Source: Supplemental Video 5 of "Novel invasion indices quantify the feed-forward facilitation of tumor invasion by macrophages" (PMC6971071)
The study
The authors develop a brightfield image-analysis method to measure how tumour cell spheroids behave when embedded in a gel (Matrigel), and use it to study signalling between LLC1 mouse lung carcinoma cells and Raw264.7 mouse macrophages.

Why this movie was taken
It is the treated half of a pair. An LLC1 spheroid is embedded in Matrigel and cultured in medium conditioned by Raw264.7 cells (RCM); no macrophages are added to the gel. The companion movie shows an LLC1 spheroid in ordinary complete medium. Single greyscale transmitted-light panel, no fluorescent marker: the densely packed spheroid appears dark and the surrounding gel lighter. Only part of the spheroid is in view, at the upper right. The printed clock (hh:mm:ss) runs from 02:00:00 to 98:00:00 over 49 frames, about 2 h per frame; the methods give 30 min intervals for 72 h for LLC1 imaging, so follow the printed clock. No scale bar.

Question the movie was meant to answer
How do the cells of the spheroid, particularly at its edge, behave over time in the gel when exposed to factors released by macrophages?

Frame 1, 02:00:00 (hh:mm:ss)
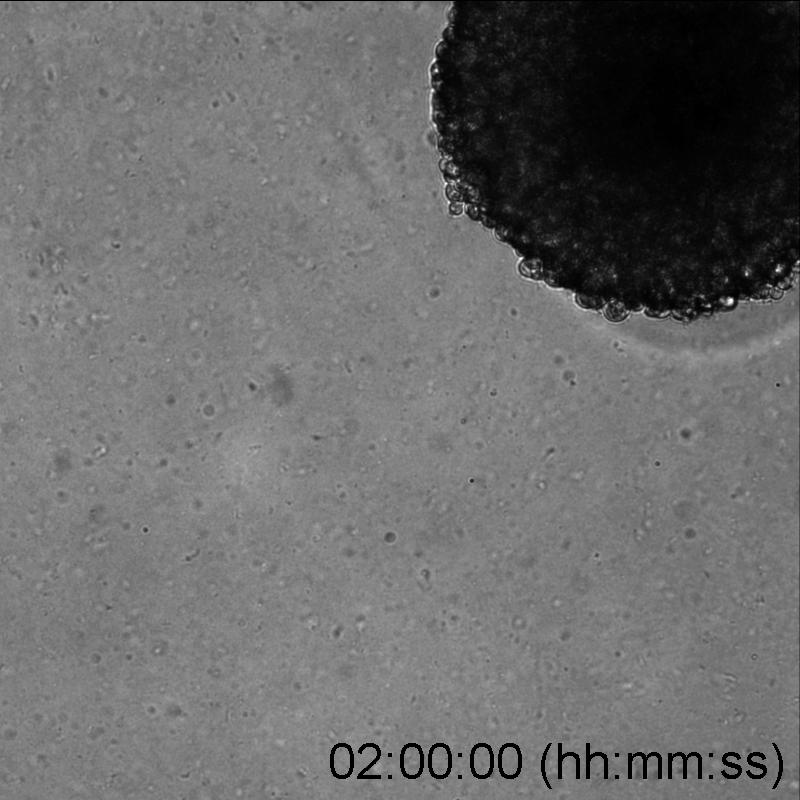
The LLC1 carcinoma cells have packed into a compact spheroid, held together by cell-cell adhesion and thick enough to block most of the transmitted light. In spheroids of this kind, outer cells have the best access to oxygen, nutrients and soluble signals, while the core is often starved; this image cannot show whether that holds here. Around it lies Matrigel, a laminin- and collagen IV-rich basement-membrane gel. To enter it, cells must loosen from their neighbours, grip the matrix through integrins, and either squeeze through its pores or cut it with proteases. In other work, medium conditioned by tumour-infiltrating macrophages made LLC cells migrate more, and co-culture with those macrophages increased their invasion through Matrigel (PMC4961254). Because no macrophages are in the gel here, any macrophage effect must come through the medium, by secreted factors or by nutrients the macrophages have used up, and separating it from a response to Matrigel itself requires the companion control.

At 2 h the spheroid is intact and not invading. Its rim cells are rounded and sit like beads along a smooth, sharp boundary, with no visible protrusions or strands reaching outward. A few bulge slightly, probably loosely attached surface cells rather than early invaders. The gel beyond holds only small scattered specks, with no recognisable tumour cells, so cells appearing there later would most likely have come from the spheroid.

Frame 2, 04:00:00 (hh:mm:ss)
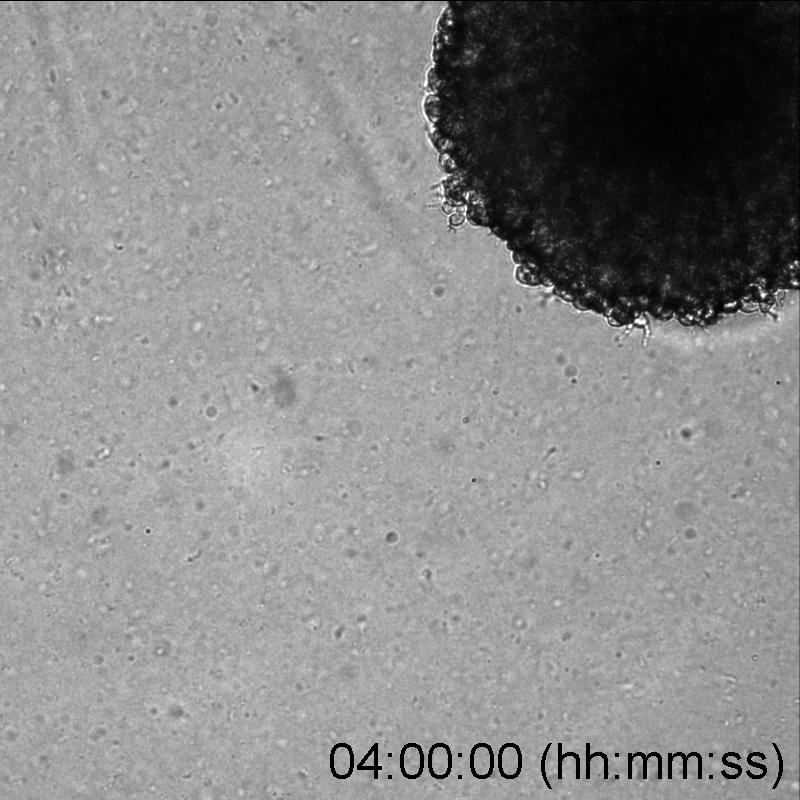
Some rim cells have begun to probe the matrix. Where the edge was beaded and smooth at 2 h, a cell on the lower rim now sends a forked pair of thin, knobbly processes into the gel, and shorter spikes project from the left flank and the lower right. These are probably actin-driven protrusions whose tips test the Matrigel for integrin attachment; collagen- and laminin-binding integrins would be likely candidates, but brightfield cannot identify them or show protease activity.

The response is patchy: most rim cells remain rounded and packed against their neighbours, and no cell body has left the spheroid. This is therefore protrusion, not yet invasion. Its appearance within 2 h fits cytoskeletal remodelling better than proliferation. The companion spheroid in complete medium still has a beaded rim without such processes at 4 h, so contact with Matrigel alone has not triggered them there. That favours something in the macrophage-conditioned medium, although this is one spheroid of each kind. The pale arc below the spheroid now lies closer to its edge, perhaps because gel has settled against the cells, though a focus change could also explain it.

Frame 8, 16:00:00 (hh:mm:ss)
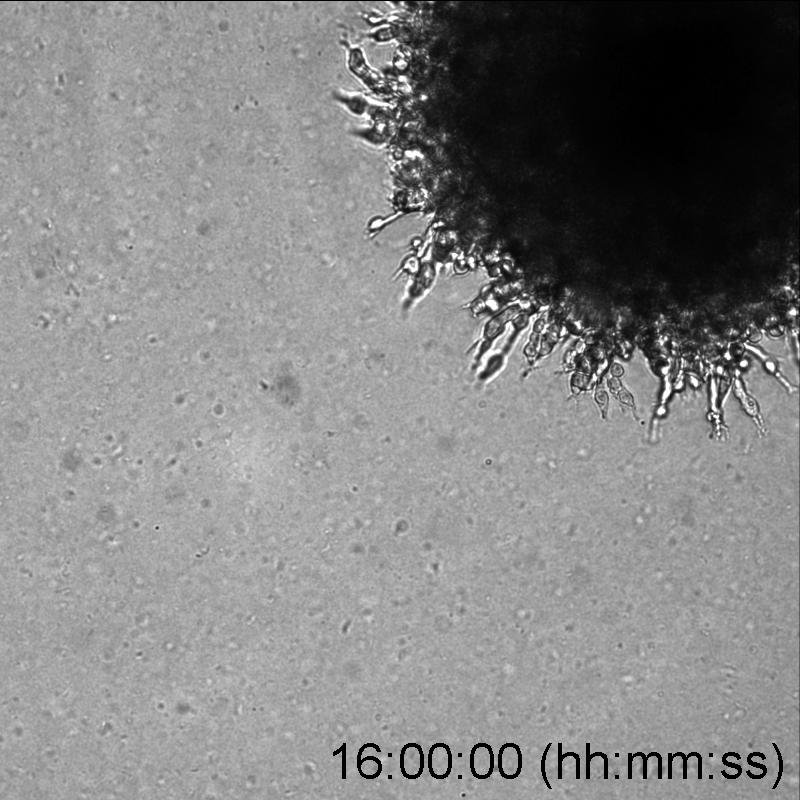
The LLC1 spheroid has moved from probing the gel to invading it. By 6 h a few cells on the lower left flank have already stretched whole bodies beyond the rim behind their processes, by 8 h spikes line most of the visible rim, and by 10 h cell bodies follow their processes into the Matrigel along much of it. By 16 h the fringe is several cell diameters deep, made of roughly radial, tapered cells and short files with thin, sometimes branched tips.

Most invaders still connect back to the mass, suggesting strand-like invasion in which leading cells open paths for followers, probably with some proteolysis. The cells also seem to pull on the matrix: fine specks in the gel, far beyond the fringe, creep steadily toward the spheroid from 4 h on, as contractile tumour spheroids draw in collagen gels (PMC7192581), although passive gel shrinkage cannot be excluded. Division may supply cells, but such rapid elongation points mainly to migration. The dense mass has changed little in outline, so the advance is concentrated at its edge.

In complete medium the companion spheroid draws its gel inward at least as fast over these hours, yet at 16 h it has only a knobbly rim of rounded cells. Pulling alone therefore does not produce invasion, and the conditioned medium is the likely trigger.

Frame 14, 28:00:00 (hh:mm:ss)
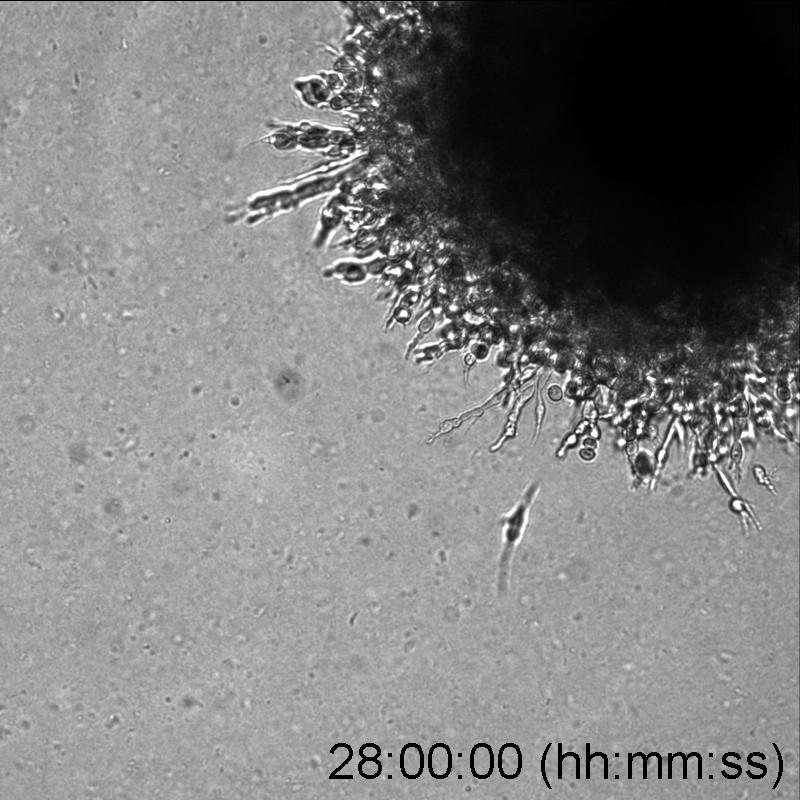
The invading front is now a continuous, deeper collar of cells, and several cells are in the gel on their own. Followers have filled gaps between the early spikes. The collar is built outside the original rim: the mass inside it has become darker rather than clearer, so the core is not visibly thinning as cells leave. Division probably helps to replace them, and some rounded cells sit in the fringe, though rounding could equally mean detachment or death. Specks in the gel now move toward the spheroid faster than before 16 h, which suggests that the larger front pulls harder on the matrix.

Strands do not advance in step. On the lower left flank, one reached far out by 22 h, then fell back slightly while neighbours caught up; the strand above it kept extending and is now a thick, multicellular file. Probably leaders repeatedly gain and lose grip on the matrix.

Single cells appear early: a round one sits just off the lower rim at 20 h and a small oval one is clear of it at 24 h. A larger isolated cell appears at 26 h with a rounded body and an outward process, and by 28 h is a bipolar spindle, typical of mesenchymal migration. Its detachment was not captured, so it may have entered from another focal plane. Collective invasion still dominates.

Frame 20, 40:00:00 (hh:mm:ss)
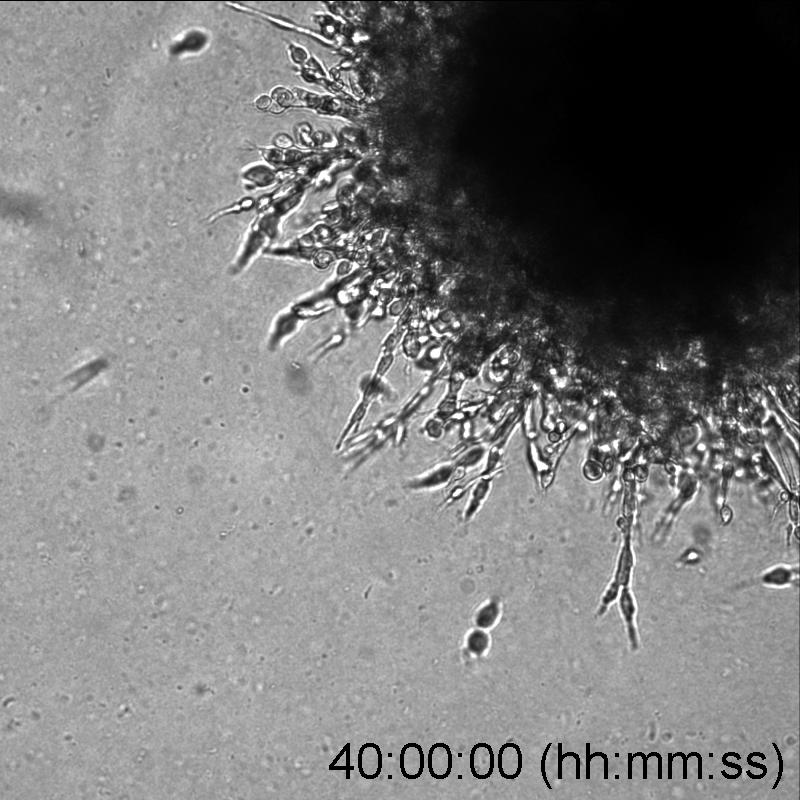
The invasion now combines strand advance, single-cell escape and growth in the gel. The isolated spindle cell shortens by 30 h, is round at 32 h, becomes two-lobed by 34 h and is a pair of cells by 36 h. This sequence fits mitotic rounding and division, although chromosomes cannot be seen. Its outward progress nearly pauses while it is round, then the pair moves farther from the spheroid, so proliferation does add invaders here, as suspected earlier.

More cells now travel alone. One beside the upper left rim at 36 h is well clear of it by 40 h, probably having loosened its cell-cell contacts. Others enter view blurred, perhaps from other depths.

Strands remain dynamic: the long left-flank file extends until 36 h and then falls back, while a lower strand pushes out and is forked at its tip by 40 h. Leaders probably gain and lose matrix traction as followers deepen the collar, which still contains most of the visible invaders.

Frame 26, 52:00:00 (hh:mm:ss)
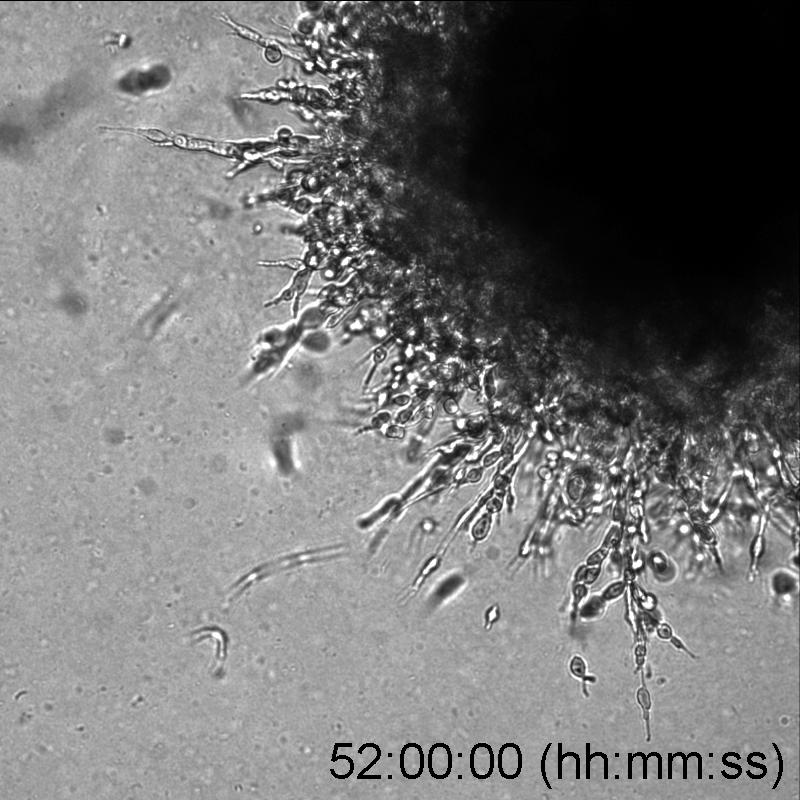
The LLC1 invasion front is now remodelling as much as advancing, with cells switching between strands and solitary travel. The divided pair separates slightly by 42 h, and by 44 h a strand has grown out to line up with it and seems to touch it. By 46 h this strand ends in a round cell, and by 48 h it is much shorter. Escape may therefore be reversible, with cells rejoining through renewed adhesion or by following the same matrix track, though 2 h gaps and focal depth leave identities uncertain.

Elsewhere cells leave: slender cells clear of a lower-left strand by 44 h are long and thin, one strongly bent by 52 h, probably stretched between matrix attachments.

The forked lower strand shortens at 44 h with a round tip cell, possibly in mitosis, then regrows beyond its earlier reach with side branches. A left-flank file extends quickly after 46 h. Between them, older strands have shortened into a crowded collar of rounded cells, which could be dividing, detached or dying.

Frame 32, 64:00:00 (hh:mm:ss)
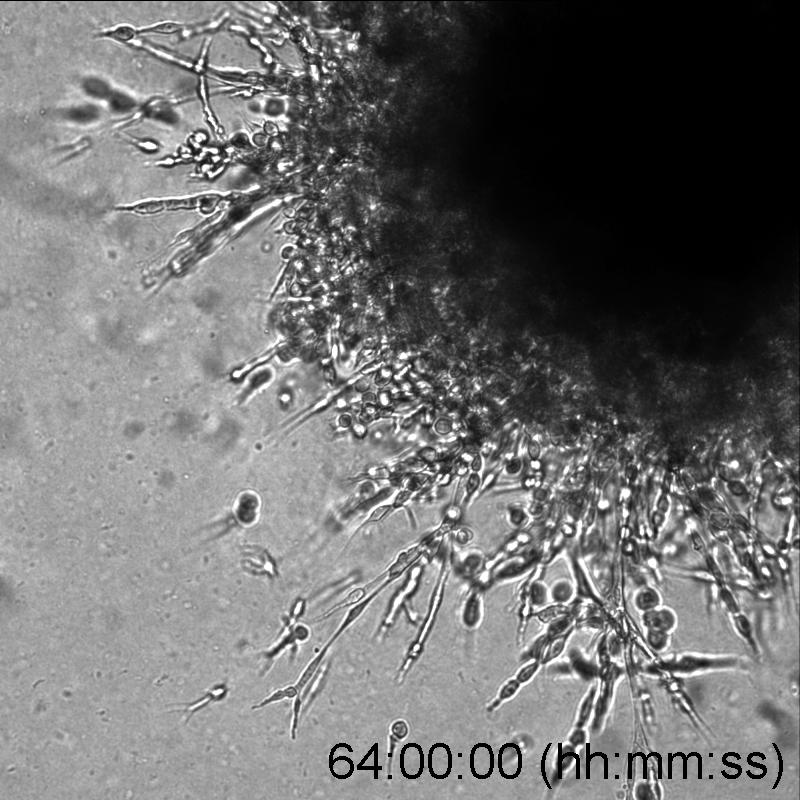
The LLC1 strands are now branching and crossing, so parts of the front are becoming a network rather than a set of separate radial files. In the lower fringe, cells turn sideways between neighbouring strands by 56 h. By 58 h they form a hub from which several multicellular branches fan out, and by 64 h some elongated cells lie almost at right angles to the outward direction. Cells at the upper left also cross by 64 h. Leaders may be following neighbours' matrix tracks or adhering to them, although overlap at different depths could mimic junctions.

Advance remains uneven. The lower-left strand lengthens markedly by 60 h and ends in a fork at 64 h, probably a leader testing two paths, with solitary cells still beyond it. The long left-flank file is blunted at 56 h by a cluster of rounded cells near its tip, pushes a thin process past the cluster by 58 h, and has drawn back by 64 h with the cluster still in place. So many round cells within 2 h suggests that the file lost grip and its cells rounded together, rather than division alone; death remains possible. Between these active sectors, the collar stays mostly short and crowded, and a file that reaches out from it at 62 h has shortened to rounded cells by 64 h, so exposure to the same medium does not make every rim region invade equally.

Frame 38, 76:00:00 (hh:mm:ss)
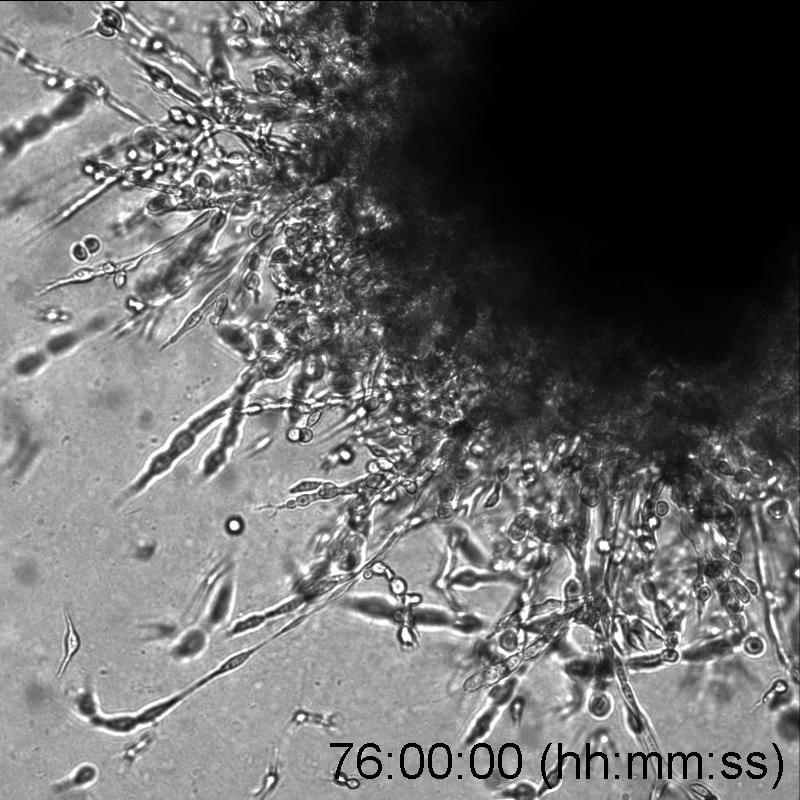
The LLC1 front is now recruiting sectors that had fallen quiet. The short, crowded collar on the lower left flank puts out lasting files from 66 h, and by 76 h these are thick, forked multicellular strands. Roughly this part of the flank also carried the longest strand at 22 h, so its quiet period was a lull rather than a fixed inability to invade. Upper-left strands have also lengthened, one reaching the edge of view.

Leaders do not keep to radial paths. The lower-left strand meets and parts from solitary cells ahead of it between 66 and 70 h, extends until about 72 h, carries rounded cells at its tip at 74 h, and by 76 h ends in a sharp hook, as if its leading cells had turned along a new matrix track or met uneven resistance. The lower hub persists throughout while its branches rearrange, so it is probably a stable meeting point rather than a chance overlap.

Gains and losses coexist: a lower-right file shortens into clustered round cells, and a curved file becomes a chain of small refractile beads by 76 h. Lost matrix grip, division or death could each round cells in this way, and without a viability marker the frames cannot choose between them.

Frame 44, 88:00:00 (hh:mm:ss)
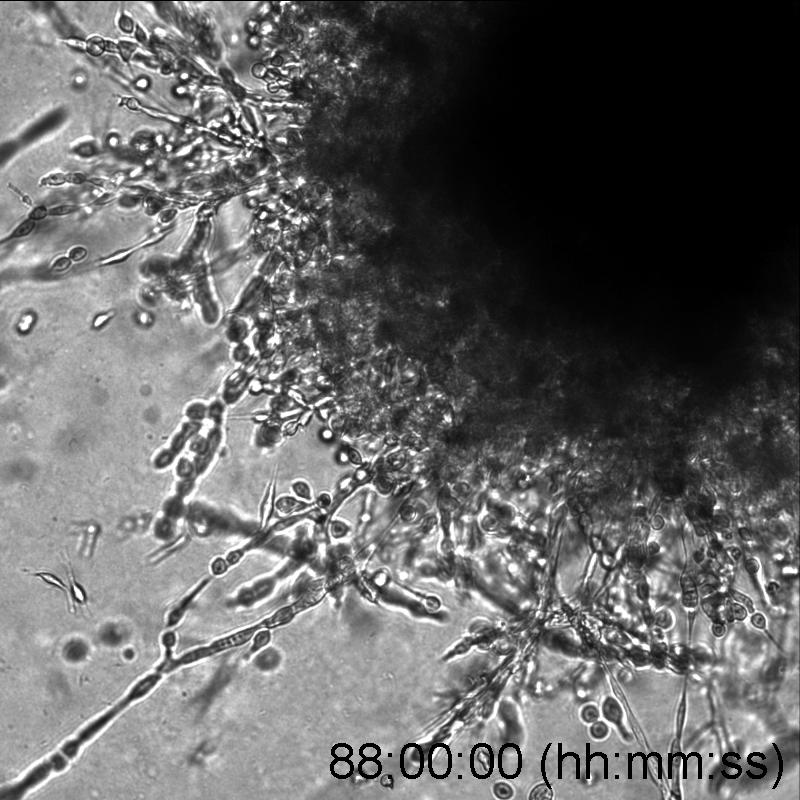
The LLC1 strands are now linking into longer pathways, but the links break and heal. By 78 h the hooked outer part of the lower-left strand has broken away as a Y-shaped group of cells, one of whose arms is the former hook. The inner part regrows to meet it, so the strand is continuous again by 80 h and extends out of view by 84 h. It breaks again at 86 h, with a rounded end facing the gap and the outer cells still joined to one another, and is rejoined by 88 h. A closer time-lapse of this edge shows thin processes bridging that gap within about an hour. Leading cells probably pull harder than some junctions can hold, and both sides then reconnect along the same matrix track.

A neighbouring file grows, forks by 82 h and shortens with round cells at its tip, then extends by 88 h to meet that strand, apparently closing a loop. The forked left-flank strands become lobed as their cells round up, while one arm shortens; division or weakened matrix grip could explain this.

The curved file that was beaded at 76 h has elongated cells in the same place by 78 h, so its rounding was probably at least partly reversible rather than death.

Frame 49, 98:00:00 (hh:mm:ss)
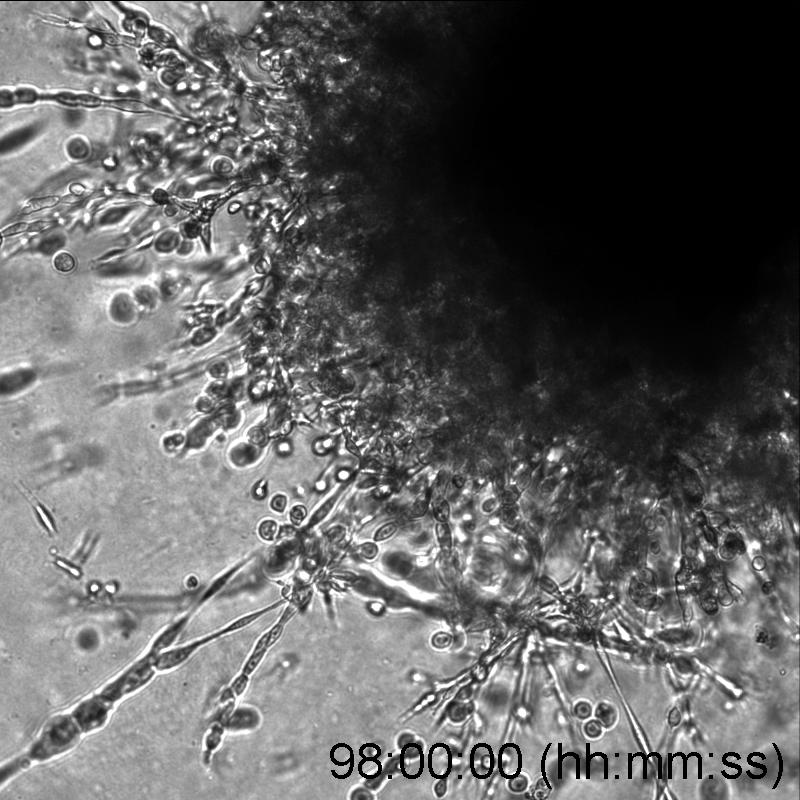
The LLC1 front is consolidating some pathways while abandoning others. The lower-left trunk stays continuous in the frames from 88 to 98 h and thickens with plump cells by 98 h, while its lower inner arm thins to slender, tapered cells. Followers have probably moved outward along an opened track, with division possibly adding more.

From the same hub, a short side branch extends between 90 and 96 h into a new single file, and an upper-left file advances quickly from about 92 h to leave view by 96 h. Conversely, the left-flank arm that reached toward the hub pulls back between 90 and 92 h, leaving clusters of rounded cells, probably after losing matrix grip. A lower-right trio stays round for several hours, longer than mitosis usually lasts, suggesting poor attachment or lost viability.

By the end, a smooth rim has become a branched, continually remodelled invasive front around a still-opaque mass. In complete medium the companion spheroid instead ends at 98 h as a larger opaque ball with only short buds and a knobbly rim. In this pair, then, the macrophage-conditioned medium goes with a switch from compact growth to dispersal, although which factor is responsible is not shown.

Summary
LLC1 carcinoma cells invade when rim cells loosen from their neighbours, extend processes, grip the Matrigel and pull themselves outward, probably through integrins, actomyosin and some proteolysis. The rim is rounded and smooth at 2 h, sends out its first processes at 4 h and its first whole cell bodies by 6 h. By 16 h, radial cells and short files form a fringe, mostly still attached to the mass. Separate cells are visible from 20 to 24 h, and by 28 h the fringe is a deeper collar. One isolated cell appears to divide between 30 and 36 h, so proliferation adds to migration. From 40 to 64 h, strands advance, shorten, fork and cross, while more cells travel alone. A left-flank sector that had fallen quiet sends out lasting files from 66 h. Between 76 and 88 h a long strand breaks and reconnects twice. By 98 h, long multicellular trunks and branching hubs surround a mass that has stayed opaque and darkened inside its original rim. Some strands have meanwhile retracted into rounded clusters.

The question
In macrophage-conditioned medium, edge cells leave the LLC1 spheroid mainly as connected strands, with some solitary spindle cells, and they keep extending, retracting and branching throughout. The frames at 2, 4, 6 and 16 h show the change from smooth rim to invasion; 24, 28 and 52 h show escape; 76 and 98 h show the branched front. The companion spheroid in complete medium starts at a similar size but stays a compact, expanding ball, with a beaded to knobbly rim and only short buds by 98 h. Matrigel alone therefore does not cause this invasion, and contact with macrophages is not needed. The conditioned medium is the likely cause, in this one pair; replicate spheroids are needed, nutrient depletion of the medium must be excluded, and no molecular pathway is shown.

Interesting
1. Specks in the gel creep toward the spheroid in both media, as if the cells pull the matrix in. In conditioned medium the far-field rate nearly doubles between 4-16 h and 28-40 h, while in complete medium it does not rise. Invading strands may add traction. I am confident of the inward motion, but less sure of its cause, since gel shrinkage could contribute. Tracking beads with myosin blocked would test this.

2. Strands meet at hubs, and links break and heal. One hub persists from 58 h to 98 h, and another feeds the lower-left trunk by 98 h. Cells may share remodelled matrix tracks or re-adhere to each other. I am fairly confident the hubs persist, but less sure of true contact, because depth can mimic junctions. Confocal imaging with labelled membranes and laminin would test this.

3. Strand tips and solitary cells often round up as advance stalls, sometimes before regrowth or an apparent division (30–36 h). Mitosis may briefly release matrix grip. I have moderate confidence for the solitary cell and low confidence for the tips, since death or detachment also causes rounding. H2B and viability reporters, with division blocked in parallel, could separate these.

4. Rim sectors take turns: one flank carries the longest strand at 22 h, is mostly short and crowded until 66 h, then forms forked strands. Loss and recruitment of leader cells, or local matrix changes, could explain it. The lull is clear, its cause speculative. Mosaic labelling with local stiffness mapping would help.

